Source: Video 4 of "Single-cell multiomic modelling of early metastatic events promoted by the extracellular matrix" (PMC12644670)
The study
The authors grow human colon cancer organoids first in a basement membrane extract (BME, such as Matrigel), then re-embed them either in BME or in a gel made from decellularized human colorectal tissue (patient-derived extracellular matrix, pdECM), and compare the organoids' form, behaviour, gene expression and chromatin.

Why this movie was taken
It is the multi-day record of the pdECM culture; a matching movie (Supplementary Video 3) follows organoids in BME. Organoids were grown 7 days in BME, subcultured and embedded in pdECM gel in complete organoid medium; no pro-metastatic ligand was added. Label-free greyscale optical (phase) images, no fluorescent marker; a single panel. Organoids lie at different depths in the gel, so some are out of focus. Seven frames, labelled Day 1 at the start and Day 7 at the end, apparently one per day. No scale bar is visible in the frames seen.

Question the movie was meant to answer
How do the size, shape, outline and surroundings of organoids embedded in pdECM change, if at all, over a week?

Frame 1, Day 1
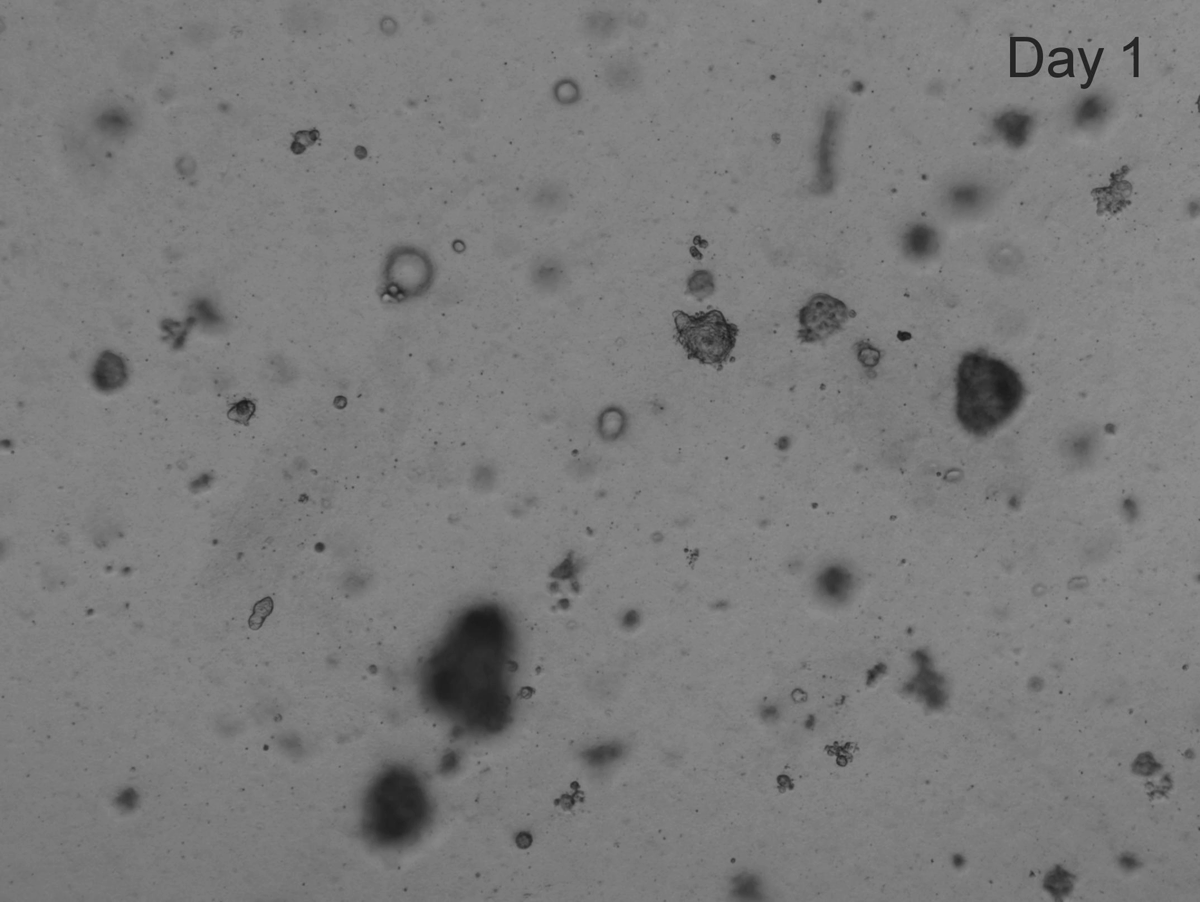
Each organoid is a colony of colon cancer epithelial cells, held together by cell–cell junctions and reading the surrounding gel through integrins and other matrix receptors. In BME, a laminin- and collagen IV-rich gel resembling basement membrane, such cells typically keep a smooth outer boundary and may polarise around a fluid-filled lumen. Decellularized colorectal tissue probably offers more fibrillar, stromal-type matrix, which cells can grip, pull on and remodel. With no pro-metastatic ligand added, the experiment asks whether this matrix alone alters growth and outline over a week.

At Day 1 the cells are still largely in the state left by subculture: a scattered mixture of single cells, small clusters and larger organoids. A few thin-walled, clear-centred rings are probably cysts that have kept or resealed a lumen. Others are dense, light-blocking masses, either solid or packed with cells and debris. Several mid-sized organoids have ragged edges with rounded cells attached, and one draws its border into pointed corners. That could be early matrix engagement, but mechanical breakage during passaging, or loosely attached dying cells, explains it equally well. No organoid has visibly sent long strands into the gel or joined a neighbour, so this serves as the baseline.

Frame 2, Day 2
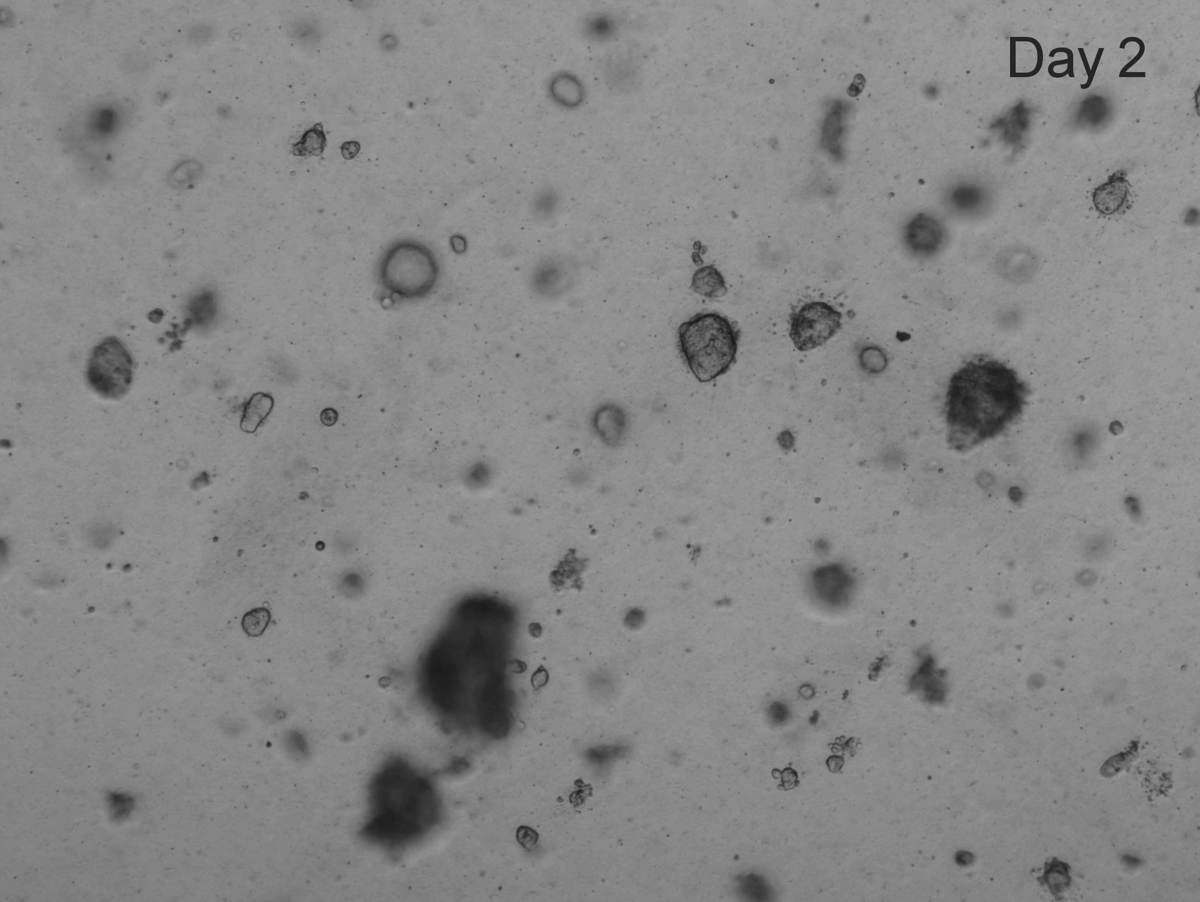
The surviving cells are re-forming closed epithelia and starting to grow. The organoid that had pointed corners now has a continuous, mostly smooth border, and the ragged colony near the upper edge has tightened into a rounded body ringed by loose particles. Resealing cell–cell junctions and cortical actomyosin tension probably pull healthy cells together while damaged cells are shed. The Day 1 points therefore look more like passaging damage than lasting matrix engagement.

Several clear-centred cysts are wider, and some small clusters have become thin-walled rings or ovals. Fluid pumped into a lumen could do this within a day, alongside division; the images cannot separate the two.

One small colony near the lower right has become a smooth oval and moved away from the cell debris beside it, which stayed in place; its rear still trails particles. This suggests a cohesive cluster beginning to crawl through the gel.

The large dense organoid's fairly even margin is now finely ragged, with a paler bulge at one end. This could be early outgrowth or dying cells collecting at its surface. No long strands or fusion are visible yet.

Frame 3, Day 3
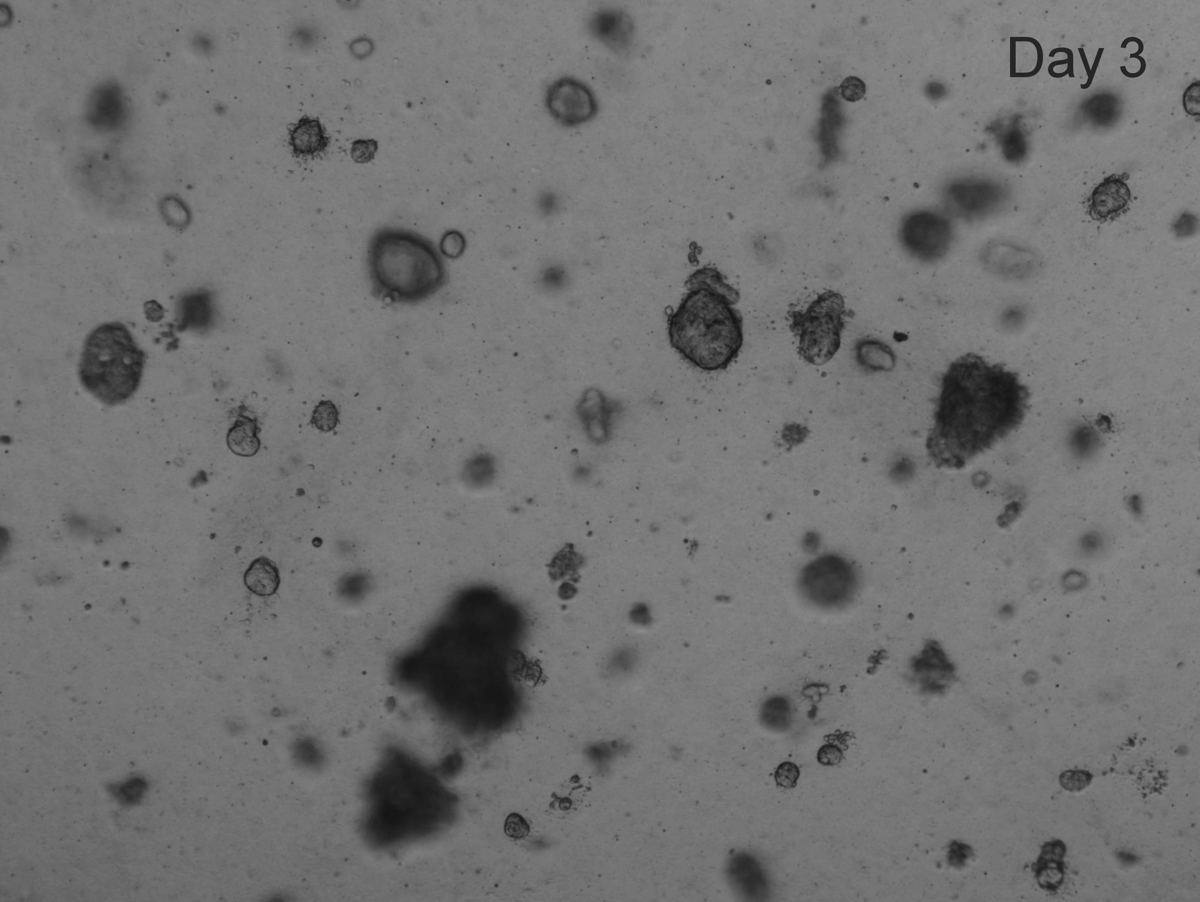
Small colonies are now moving bodily through the gel. One near the lower right has shifted by about its own length since Day 2, leaving its debris cloud and a thin trail of particles behind; another on the left has moved just as far from a similar trail, and a bean-shaped one is withdrawing from its old debris. Particles in the surrounding gel hold their places, so this is neither drift nor settling of the whole gel. Cohesive clusters probably pull on matrix at the front and shed cells or fragments at the rear; seeded clusters of other epithelial organoids are also known to migrate through matrix (PMC7903752).

The large organoids grow where they are. The mid-field one has widened, and its small neighbour, separate on Day 2, now lies against it as a curved cap; a dark boundary still divides them, so fusion is not shown. Two small colonies beside the darkest mass have also met.

The largest clear cyst has enlarged and become angular, and another is lobed, perhaps through uneven growth, partial collapse or local gel resistance. The large dense organoid keeps its bristled margin, and its bulge is longer and more granular.

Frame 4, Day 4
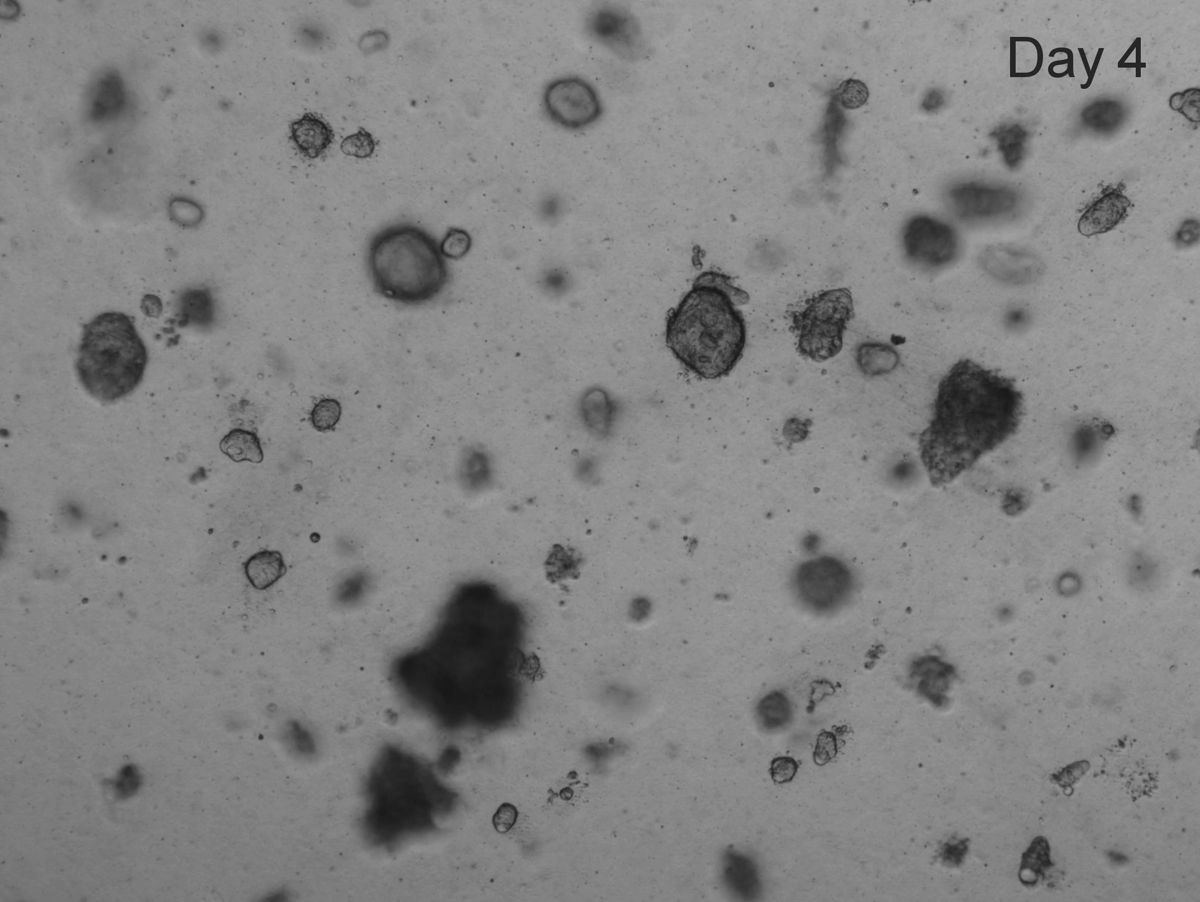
The small colonies that travelled on Day 3 have nearly stopped, and several now change shape in place: the left one has become angular, the bean-shaped one has broadened, and the lower-right one has tapered, with a clear bleb at one end. Their particle trails remain where they were left. Changes in adhesion, traction on local fibres or polarity could each turn movement into reshaping; daily frames cannot tell a true halt from a detour.

The fluid-filled cysts round up. The largest is nearly circular again and the lobed one is closer to a simple oval, as expected if lumen pressure re-inflates a sealed epithelium. Their Day 3 distortion was therefore probably transient. The small organoid beside the largest cyst has hardly moved, but both have grown until their outlines touch.

The large dense organoid has drawn its granular end into a blunt taper packed with rounded cells. Because this end stays continuous with the body and keeps advancing, cohesive outgrowth now seems likelier than shedding alone, though it is not proof of invasion.

The mid-field organoid has expanded against its neighbour, now a thinner crescent, but a dark boundary persists; fusion is still unproven.

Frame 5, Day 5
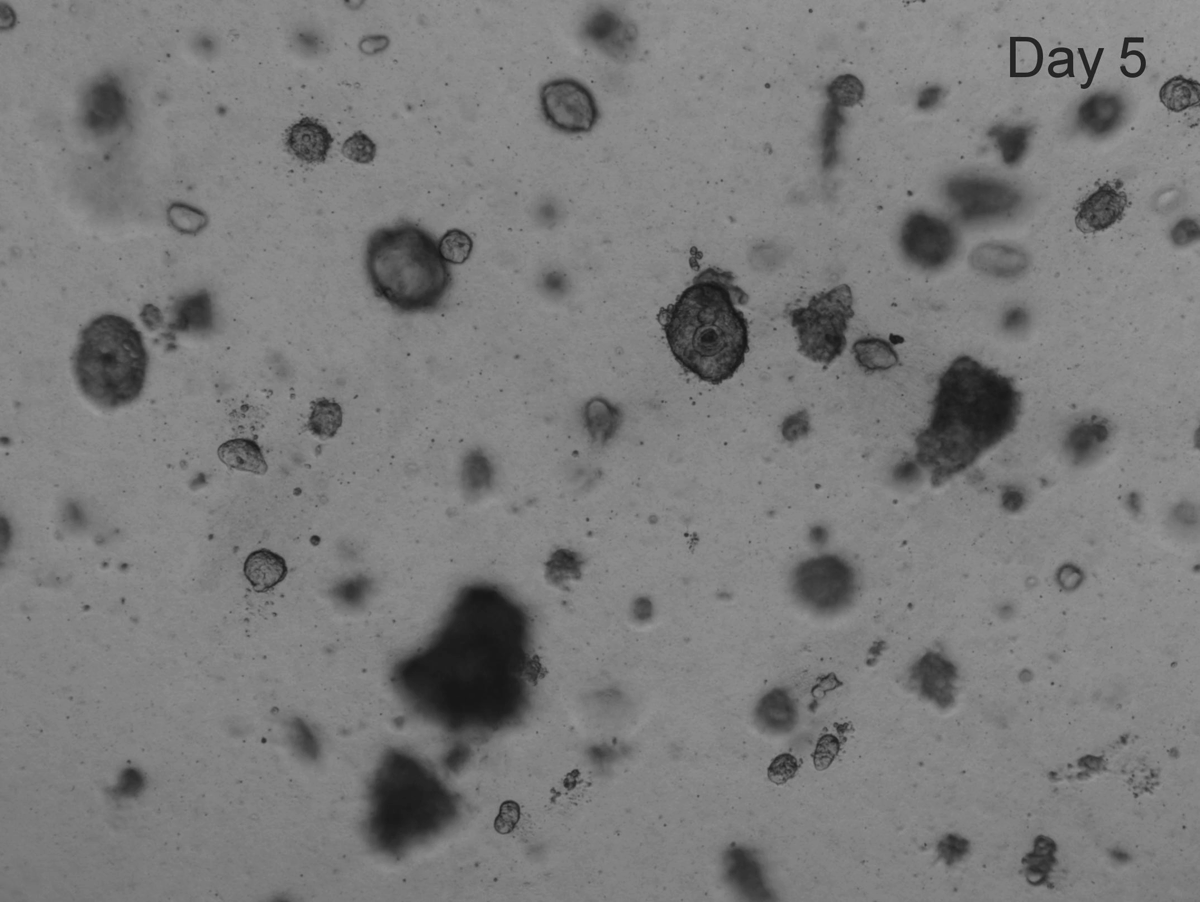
Organoid outlines keep changing without settling on one form, and more margins are becoming rough. The upper cyst has gone from round to lemon-shaped with two pointed ends, and the largest cyst has a fuzzier, less even rim. Day 4's rounding was therefore not a stable recovery. Lumen pressure, leakage and uneven pull from the gel could all contribute. One small organoid on the left has regained a finely spiked edge, from short protrusions or from dying cells clinging to it, while its angular neighbour has rounded up, so the response is mixed.

The travelling colony near the lower right is coming apart or doubling back: a smaller, ragged body now lies nearer its starting point, with pieces left where it stood on Day 4. Cell death and a retreat that sheds cells both fit.

The mid-field organoid has a neat ring at its centre, and the large one at the left edge keeps a dark central spot. These are probably small lumens or trapped dead cells, though a shift in focus could contribute. Its crescent neighbour is still visible along the border, thinner and more ragged.

The dense organoid keeps its granular taper, and a small out-of-focus colony now lies against that end.

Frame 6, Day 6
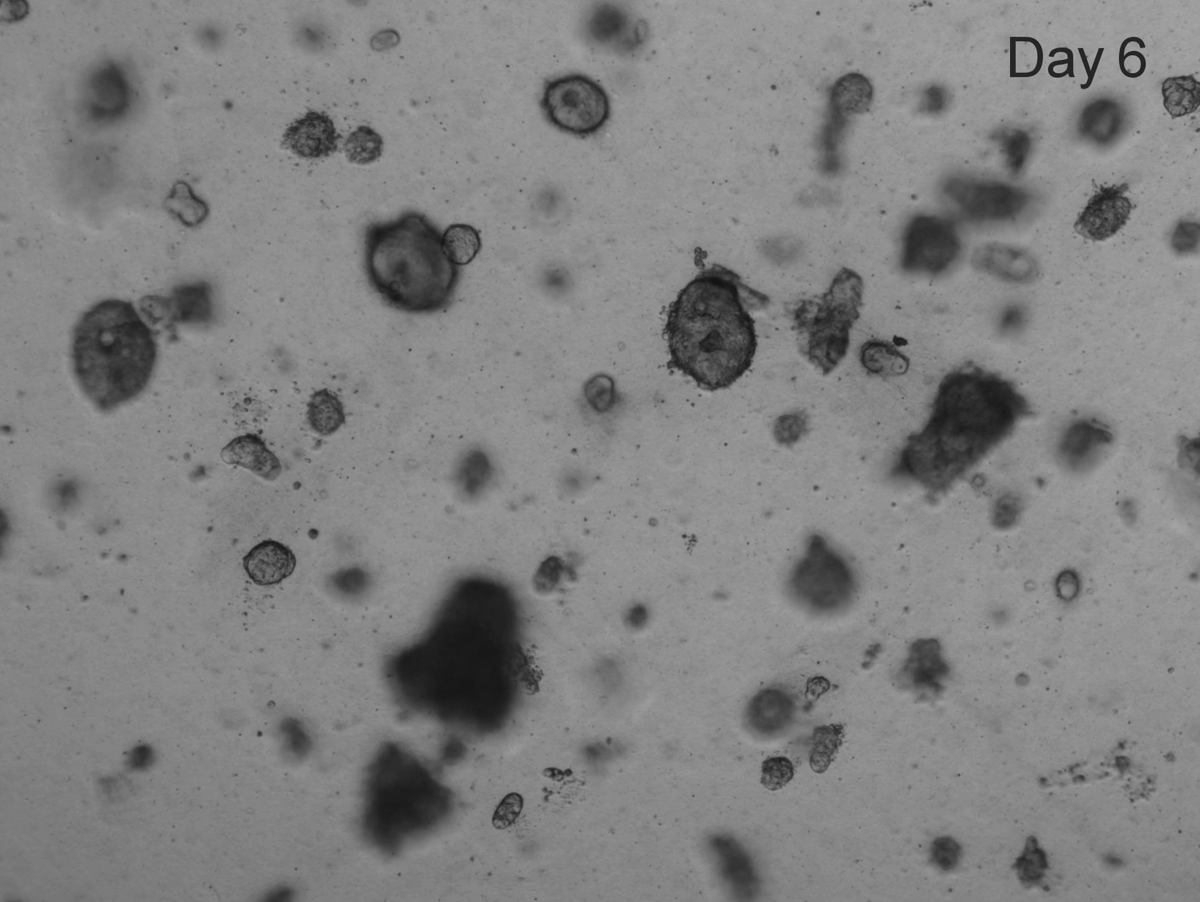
Organoids are now meeting neighbours as well as bulging locally. A round, out-of-focus organoid has acquired a conical cap exactly where a small separate colony sat beside it from Day 2 to Day 5, so the two have joined or overlap in depth; this is probably coalescence rather than a new bud. The small colony beside the dense organoid has likewise become a dark shoulder on its flank, which makes that end look square, while the granular tip remains. In other organoid cultures, touching epithelia can fuse and connect their lumens (PMC7903752), but no shared lumen is visible here.

The largest cyst has raised peaked shoulders along one side, and the left-edge organoid has drawn one end into a blunt point. Local division, traction on matrix or a softer patch of gel could each direct this.

The mid-field organoid has enlarged, but its neat central ring has become irregular dark patches, so a stable lumen now seems less likely. The upper cyst has lost its points and gained a thicker-looking wall and a dark internal spot; a small thin-walled one has become lobed.

Near the lower right, only a small body remains, closer to the start of the old particle trail. A formerly lobed cyst in mid-field has shifted about 30 µm-independent image steps, close to its own width, away from a faint smear.

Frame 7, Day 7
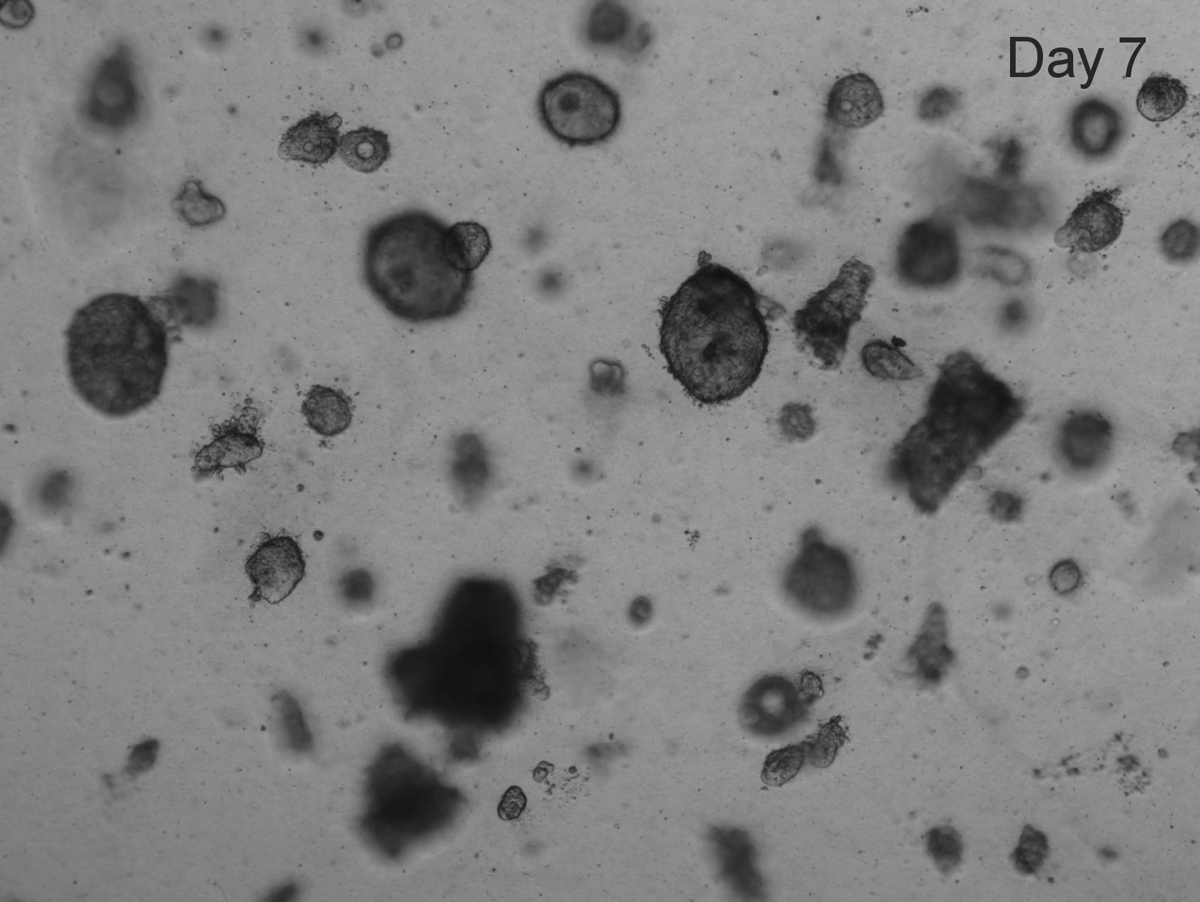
The organoids keep growing, but the larger ones have reabsorbed their points. The largest cyst has lost its peaked shoulders and the left-edge organoid its blunt tip, and both are now wider and rounder, so the directed expansion of Day 6 was largely transient for these two. Lumen pressure or even proliferation under cortical tension probably restored them.

Smaller colonies diverge more. One near the right edge has enlarged the smooth, pale bulge opposite its debris-covered side; a round one has become angular with a side bud; a star-shaped one now tapers. Local growth or traction on matrix could do this. The bean-shaped colony has moved again by about a third of its length, and rounded cells now cluster along its sides, most of them facing its old trail; its larger, continuous body favours shedding or outgrowth over collapse. Two pairs of small neighbours now meet, without proven fusion.

The mid-field organoid has enlarged with a bristled rim. The dense one has extended its blunt end further and is now nearly twice as long as on Day 1 but only about a third wider, so its growth has been directional. After a week in pdECM no long invasive strands are visible, but small colonies have travelled as groups.

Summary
Colon cancer organoids are cohesive epithelial colonies whose outline and position reflect division, lumen pressure, cortical tension, and grip on the surrounding matrix. At Day 1 they are scattered clusters, thin-walled cysts and dense masses, some ragged from passaging. By Days 2–3 surviving cells have closed into continuous epithelia and many colonies have grown. Over the same days several small colonies move bodily through the gel, up to about one body length in a day, leaving stationary particle trails; most slow by Day 4, and some move again on Days 6–7. Larger organoids stay in place while their outlines fluctuate: the largest cyst is angular on Day 3, round on Day 4, peaked on Day 6 and round again on Day 7. The dense organoid grows directionally, nearly doubling in length while widening by about a third. Expanding or moving neighbours meet from Day 3 onward, and by Day 6 a small colony has joined or overlapped a larger one as a cap. Forces are not visible and matrix fibres are at best faint streaks, so the mechanisms remain inferred.

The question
The movie answers this partly. Many organoids grow: between Days 1 and 7 the largest cyst roughly doubles in diameter, the left-edge organoid grows about 2.5-fold, and the two darkest masses, though out of focus, widen by about a third, mostly by Day 3. Shape becomes more varied, with elongation, local points, bulges and tapers, though large cysts often round up again. Margins become rough or bristled on several organoids. The surroundings change too: particle trails mark where small colonies have been, and neighbours come into contact. No long invasive strands or proven fusion appear, so the clearest matrix-related behaviour is collective movement of small colonies. In the matching BME movie, organoids form smooth-lobed, grape-like masses and mostly stay in place; day-to-day shifts of more than half a diameter are about 2% of tracked steps there and 7% here. One field per matrix is not enough to attribute the difference to pdECM; replicates are needed.

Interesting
1. One small colony near the lower right leaves its debris cloud by Day 2, is a full body length further on Day 3, and stalls on Day 4. A smaller body then lies progressively closer to the start, with fragments left along the track. Outward migration is clear (high confidence); whether it retreated while shedding cells or died and fragmented is not (low confidence). In the paper's 15-hour pdECM movie small colonies spread, round up and travel within hours, so frequent imaging with a caspase reporter and a nuclear label would separate these.

2. The largest cyst repeatedly distorts and rounds up while its overall size keeps rising. This could mean changing contractility or partial lumen leakage and refilling (low to moderate confidence; daily frames may miss faster changes). Inflation and collapse cycles are known in other epithelial organoids (PMC7903752). Time-lapse z-stacks, CFTR inhibitors and myosin inhibition would test this.

3. The largest cyst also loses its clear centre, appearing denser by Days 6–7, and the upper cyst gains a dark internal spot. Cells may be filling the lumen, or dead cells collecting there, as the wall thickens; depth and focus could contribute (low confidence). Confocal sections stained for actin, apical markers, Ki67 and cleaved caspase-3 would show which.

